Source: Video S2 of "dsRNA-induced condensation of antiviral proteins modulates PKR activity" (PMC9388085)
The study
The authors deliver the synthetic double-stranded RNA poly(I:C) into cultured human A549 lung carcinoma cells and follow where PKR, which senses dsRNA and can shut down translation by phosphorylating eIF2α, is located relative to cytoplasmic RNA-protein granules.

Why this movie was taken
It is one of a set (Videos S1-S5) of live cells followed after poly(I:C) transfection (500 ng/mL in the matching figure). The cells lack endogenous PKR and RNase L (double knockout) and stably express mApple-PKR and GFP-G3BP1. Green should be GFP-G3BP1, a stress granule marker; stress granules serve as a readout of translational shutoff. Magenta should be mApple-PKR. The file has no caption of its own, so the cell line and colours are inferred from the text and matching figure. Single panel; the printed clock runs from 60.0 to 127.5 min, presumably after transfection, about 2.5 min per frame over 28 frames. A scale bar is drawn, but its length is not stated for this movie.

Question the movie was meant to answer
How do the distributions of PKR and G3BP1 change over time after dsRNA delivery, and how do they relate to each other in time and in position within the cell?

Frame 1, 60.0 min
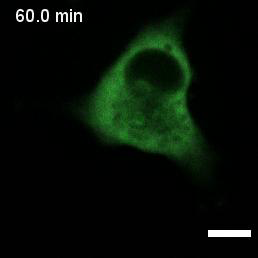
This A549 cell is still translating, as far as its granule reporter can tell: GFP-G3BP1 is spread through the cytoplasm, excluded from the large nucleus, and not gathered into stress granules. The uneven, dimmer zone beside the nucleus is probably packed with organelles and vesicles that displace cytosol.

Two sensors of the cell's state are being followed. PKR is normally an inactive monomer in the cytoplasm; when several molecules bind one long dsRNA, they dimerise, autophosphorylate and phosphorylate eIF2α. That starves initiation of ternary complex, so ribosomes run off their mRNAs, and G3BP1 binds the exposed RNA and condenses with it into stress granules. G3BP1 granules therefore report shutoff downstream of PKR. Because RNase L is deleted, its widespread mRNA decay cannot remove the RNA that builds these granules, and with endogenous PKR gone the only PKR is the tagged one.

An hour, presumably, after poly(I:C) transfection, mApple-PKR is dispersed as well: a faint signal follows G3BP1 through the cytoplasm, is nearly absent from the nucleus and forms no distinct cluster. That dilute pool is what dsRNA would have to gather. Either little dsRNA has escaped into the cytosol, or PKR activation is still below the threshold for granule assembly; this frame cannot separate these. The test is whether PKR concentrates before G3BP1, and whether in the same places.

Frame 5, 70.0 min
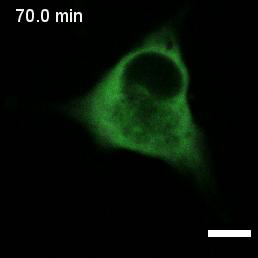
The cell has still not crossed the threshold for stress granule assembly. Over these ten minutes GFP-G3BP1 stays dispersed through the cytoplasm, and mApple-PKR forms no cluster I can distinguish from background. The thin arc of G3BP1 at the nuclear edge facing the organelle-rich zone was already there at 60 min and only changes shape slightly. It is probably cytoplasm lying in a nuclear fold rather than a nascent granule, which should round up and draw in G3BP1 from its surroundings.

This lag fits slow delivery. Lipid-transfected RNA generally enters by endocytosis and must escape the vesicle before cytosolic PKR can bind it. The small G3BP1-free body beside the nucleus could be such a vesicle, but it could equally be a vacuole or lipid droplet, since poly(I:C) is unlabelled. Some eIF2α may already be phosphorylated, because granules appear only once enough mRNA is free of ribosomes; their absence does not prove that PKR is inactive.

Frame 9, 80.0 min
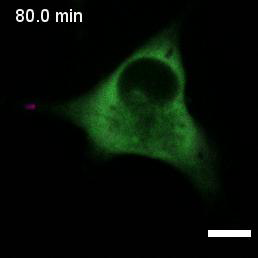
The first candidate PKR cluster has appeared, while G3BP1 remains dispersed and the cell has still assembled no stress granules. mApple-PKR marks one small, slightly elongated body in the outer part of the thin process, absent at 77.5 min and still dim at 80 min, though it already stands out from the dispersed PKR. G3BP1 is not enriched there, and small brighter patches in the organelle-rich zone fluctuate without growing into granules. The dispersed PKR pool in the cell body has not measurably changed since 60 min.

If the body is inside the cell, the likeliest explanation is that PKR molecules have begun to bind long poly(I:C) freshly released into the cytosol, or several such RNAs held together. Such crowding would favour dimerisation and autophosphorylation, but the tag reports position, not kinase activity. An abrupt vesicle rupture could explain the sudden onset, as could a cluster moving into focus. A single appearance so far from the cell body could also be fluorescent debris or a transfection complex on the surface. Persistence, further clusters, or a fall in the dispersed pool would argue for PKR assembly.

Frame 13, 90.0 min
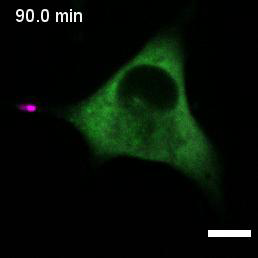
PKR keeps accumulating at the same site, apparently at the expense of its dispersed pool, and G3BP1 may be starting to condense elsewhere. The mApple-PKR body in the process brightens at each time point, about tenfold in integrated signal since 80 min, and gains a dimmer extension on the side away from the cell body. Over the same ten minutes the dispersed PKR in the cell body, steady for the first 20 minutes, falls by about a tenth on average and by more in the cytoplasm nearest the process, while dispersed G3BP1 changes little. This favours recruitment of cytoplasmic PKR onto dsRNA held at this spot over inert debris or a focus shift. Bleaching is an unlikely cause, because the pool did not fall before the cluster appeared. G3BP1 is still not visibly enriched there.

GFP-G3BP1 stays smooth until 87.5 min, apart from a few faint specks that do not grow. At 90 min the cytoplasm turns grainy, with fine specks around the base of the process. If they grow, these are nascent stress granules, about ten minutes after PKR clustering: time enough for eIF2α phosphorylation and ribosome run-off. Phosphorylated eIF2 can diffuse and inhibit its exchange factor eIF2B, so shutoff need not stay beside the PKR cluster. One grainy frame is not yet proof.

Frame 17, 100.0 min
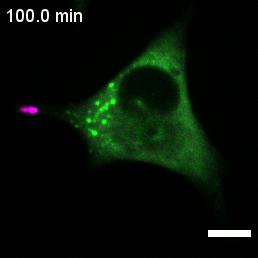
The cell has crossed the stress granule threshold, but only on the side facing the PKR cluster. The 90 min graininess was real: distinct GFP-G3BP1 granules form at the base of the process by 92.5 min, reach the near edge of the nucleus by 95 min, then brighten and enlarge. G3BP1 between them dims as they draw from the dispersed pool, and paired, elongated granules suggest coalescence, though individual granules cannot be followed reliably. By 100 min fine specks extend along both flanks of the process base, while the far cytoplasm is still smooth.

This order fits PKR activated at or near its cluster inside this cell, with phosphorylated eIF2 diffusing away while phosphatases oppose it, so that the nearest cytoplasm passes threshold first. The cluster itself need not be where eIF2α is phosphorylated. In another cell line, eIF2α was not recruited to PKR clusters, and breaking up clustering raised eIF2α phosphorylation (PMC9086502); part of the clustered PKR there exchanged with the cytosol in seconds. Active PKR leaving the cluster could therefore carry the signal just as well.

The cluster's dimmer extension has filled in, making one elongated body, and the dispersed PKR pool is now down by about a fifth. The new granules take up G3BP1 without measurable PKR enrichment, so they look like a consequence of PKR activation rather than its site.

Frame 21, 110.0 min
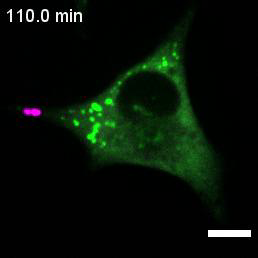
Stress granule assembly is spreading beyond the region next to PKR, while the first granules mature. Beyond the nucleus, G3BP1 in the cell's upper arm shows faint specks at 102.5 min that become distinct granules by 105-110 min, and the dispersed signal around them dims. Granules in the thin cytoplasmic strip leading there become clear only at 107.5-110 min, and the organelle-rich zone, which lies closer to PKR than the upper arm does, is still without clear granules. So visible assembly is not a strict function of distance. The strip and the organelle zone may hold too little free RNA and G3BP1 to show condensation early, whereas the upper arm is rich in cytosol. The farthest cytoplasm, in the opposite arm, is still largely smooth. That fits an inhibitory signal that weakens with distance combined with local differences in threshold, though a second PKR source out of focus is not excluded.

At the base of the process, granules become larger and irregular, some forming chains. This suggests contact and perhaps fusion, plus continued recruitment of G3BP1 and mRNA. PKR stays in one two-lobed cluster without visible G3BP1. It gains only a little more signal, and the dispersed PKR pool has stopped falling on average, so recruitment is slowing while granule assembly spreads without PKR visibly following it.

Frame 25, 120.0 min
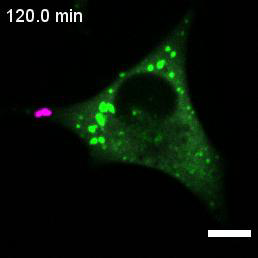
Granules, and by inference shutoff, have now reached most of the cytoplasm. GFP-G3BP1 specks are faint in the opposite arm at 115 min, clear there and along the nuclear flank farthest from PKR at 117.5 min, and extend almost to that arm's tip by 120 min. Small specks also appear in the organelle-rich zone from about 115 min and, by 117.5 min, in the outer process beyond the PKR cluster. Full spread thus takes about 25 minutes after the first granules. A freely diffusing protein usually crosses a cell in minutes, and in other cells of this set granules spread across the cell in roughly 2.5-10 minutes. The slow spread here probably reflects phosphorylated eIF2α building up weakly against phosphatases, perhaps because its one visible PKR cluster sits out in a narrow process. A late local source remains possible, but no second PKR cluster is visible.

At the base of the process small granules give way to fewer, larger ones. The chain seen at 110 min has separated into rounder bodies by 115, and new touching groups form by 117.5-120, so contact is not always followed by fusion.

The PKR cluster shifts toward the cell body by about a fifth of the scale bar between 115 and 117.5 min, and tilts. The nucleus and the base of the process stay nearly in place, so the cluster moves along the process rather than with the cell body. It still shows no G3BP1 enrichment.

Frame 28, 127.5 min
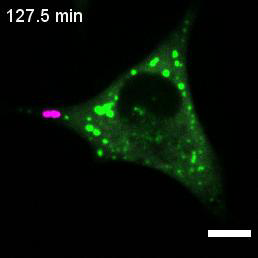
Granules are now present across the cell, and the early ones keep clustering together. On the nuclear flank beyond the upper arm, two granules touch at 122.5 min. By 125 min one rounder body lies there, but a second, similar body lies nearby, so at this sampling fusion cannot be told from a brief contact. The largest granules beside the process are already joined at 122.5 min, form a lobed mass at 125 and have not rounded by 127.5, so they may be viscous or merely docked. In the far arm, specks sharpen and persist but mostly stay small, consistent with later assembly there.

The PKR cluster keeps its size, moves again toward the cell body, mostly between 125 and 127.5 min, and changes tilt. The base of the process keeps its width and position, so the cell body edge is not visibly pulling in. Transport or flow along the process is more likely, although shortening of the thin outer part is not excluded. A small G3BP1 granule lies just beside the cluster yet shows no visible PKR, so even close neighbours remain separate.

In this cell, PKR clustered about ten minutes before G3BP1, and granules then spread to the rest of the cytoplasm, starting nearest the cluster. That supports PKR activation outside stress granules, though kinase activity and poly(I:C) were not imaged. The granules carry no measurable excess of PKR, although a slight one could go undetected.

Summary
PKR is activated when several molecules bind the same long dsRNA. It then phosphorylates eIF2α, initiation stalls, ribosomes run off, and G3BP1 condenses with the exposed mRNA into stress granules. In this cell GFP-G3BP1 stayed dispersed from 60 to 87.5 min. mApple-PKR, at first a faint, steady cytoplasmic pool, first concentrated at 80 min in one small, dim body in the outer part of the thin process. That body brightened about tenfold by 90 min and gained a second lobe, while the dispersed PKR pool fell by about a fifth by 100 min, first and most near the process. This fits recruitment of dilute PKR onto poly(I:C), which is unlabelled. G3BP1 turned grainy at the base of the process at 90 min and formed clear granules there by 92.5 min. Granules appeared in the upper arm at 102.5-110 min and in the opposite arm at about 115-120 min, while the dispersed G3BP1 signal fell. The early granules grew and gathered into larger bodies, while most late ones were still small at 127.5 min. This order fits an inhibitory signal, probably phosphorylated eIF2, building up outward from the side of the PKR cluster. From about 115 min the cluster moved along the process toward the cell body, still without visible G3BP1.

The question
The movie answers the question clearly for this one cell, but only partly for mechanism. PKR goes from a dispersed pool (60 min) to a single cluster (80 min) about ten minutes before G3BP1 begins to condense (90-92.5 min). The two stay separate: granules form nearest the PKR cluster first (100 min), then in the upper arm (110 min), and finally cell-wide (127.5 min), when a small granule sits beside the cluster without visible mixing and granules show no measurable excess of PKR. Other cells of this set show the same order, with granules starting on the cluster's side 2.5-10 minutes after PKR clusters. PKR therefore does not need visible stress granules in order to cluster, and granule assembly probably follows its activation. Whether the cluster is itself the active kinase is not shown. Other work disagrees: one study proposed that clustering keeps PKR away from eIF2α (PMC9086502), while a review notes evidence that clustering accompanies translation repression (PMC11234502). Kinase activity, dsRNA and translation were not imaged, and an out-of-focus cluster could be missed.

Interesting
1. Granule assembly crosses this cell in about 25 minutes, starting near PKR, against roughly 2.5-10 minutes in the other cells. Phosphorylated eIF2α could form a gradient held back by phosphatases, weak here because one cluster sits out in a narrow process. Distance is not the whole story: the organelle-rich zone lies closer than the upper arm but assembles later, and the far nuclear flank, about as far as the upper arm, lags it by some 15 minutes. Local RNA or G3BP1, or a hidden source, could contribute. The order is clear; the cause is moderately likely. Test: activate PKR locally, image a translation reporter and vary phosphatase activity.

2. The dispersed PKR pool drops as the cluster grows, and cluster growth then slows from about 105 min while the two-lobed shape persists. Binding sites on dsRNA may be filling up, which would fit an RNA scaffold rather than a freely growing liquid, or two clusters may be docked. The loss of pool is moderately certain; the scaffold is a guess, because the bright signal is saturated. Test: photobleach one lobe and use labelled poly(I:C).

3. The PKR cluster moves toward the cell body late, by about a third of the scale bar in 12.5 minutes and in jumps, while the base of the process stays in place. This could be microtubule transport, cytoplasmic flow or shortening of the outer process. The movement is clear but its cause is uncertain. Test: label membrane and microtubules, then inhibit dynein or myosin II.

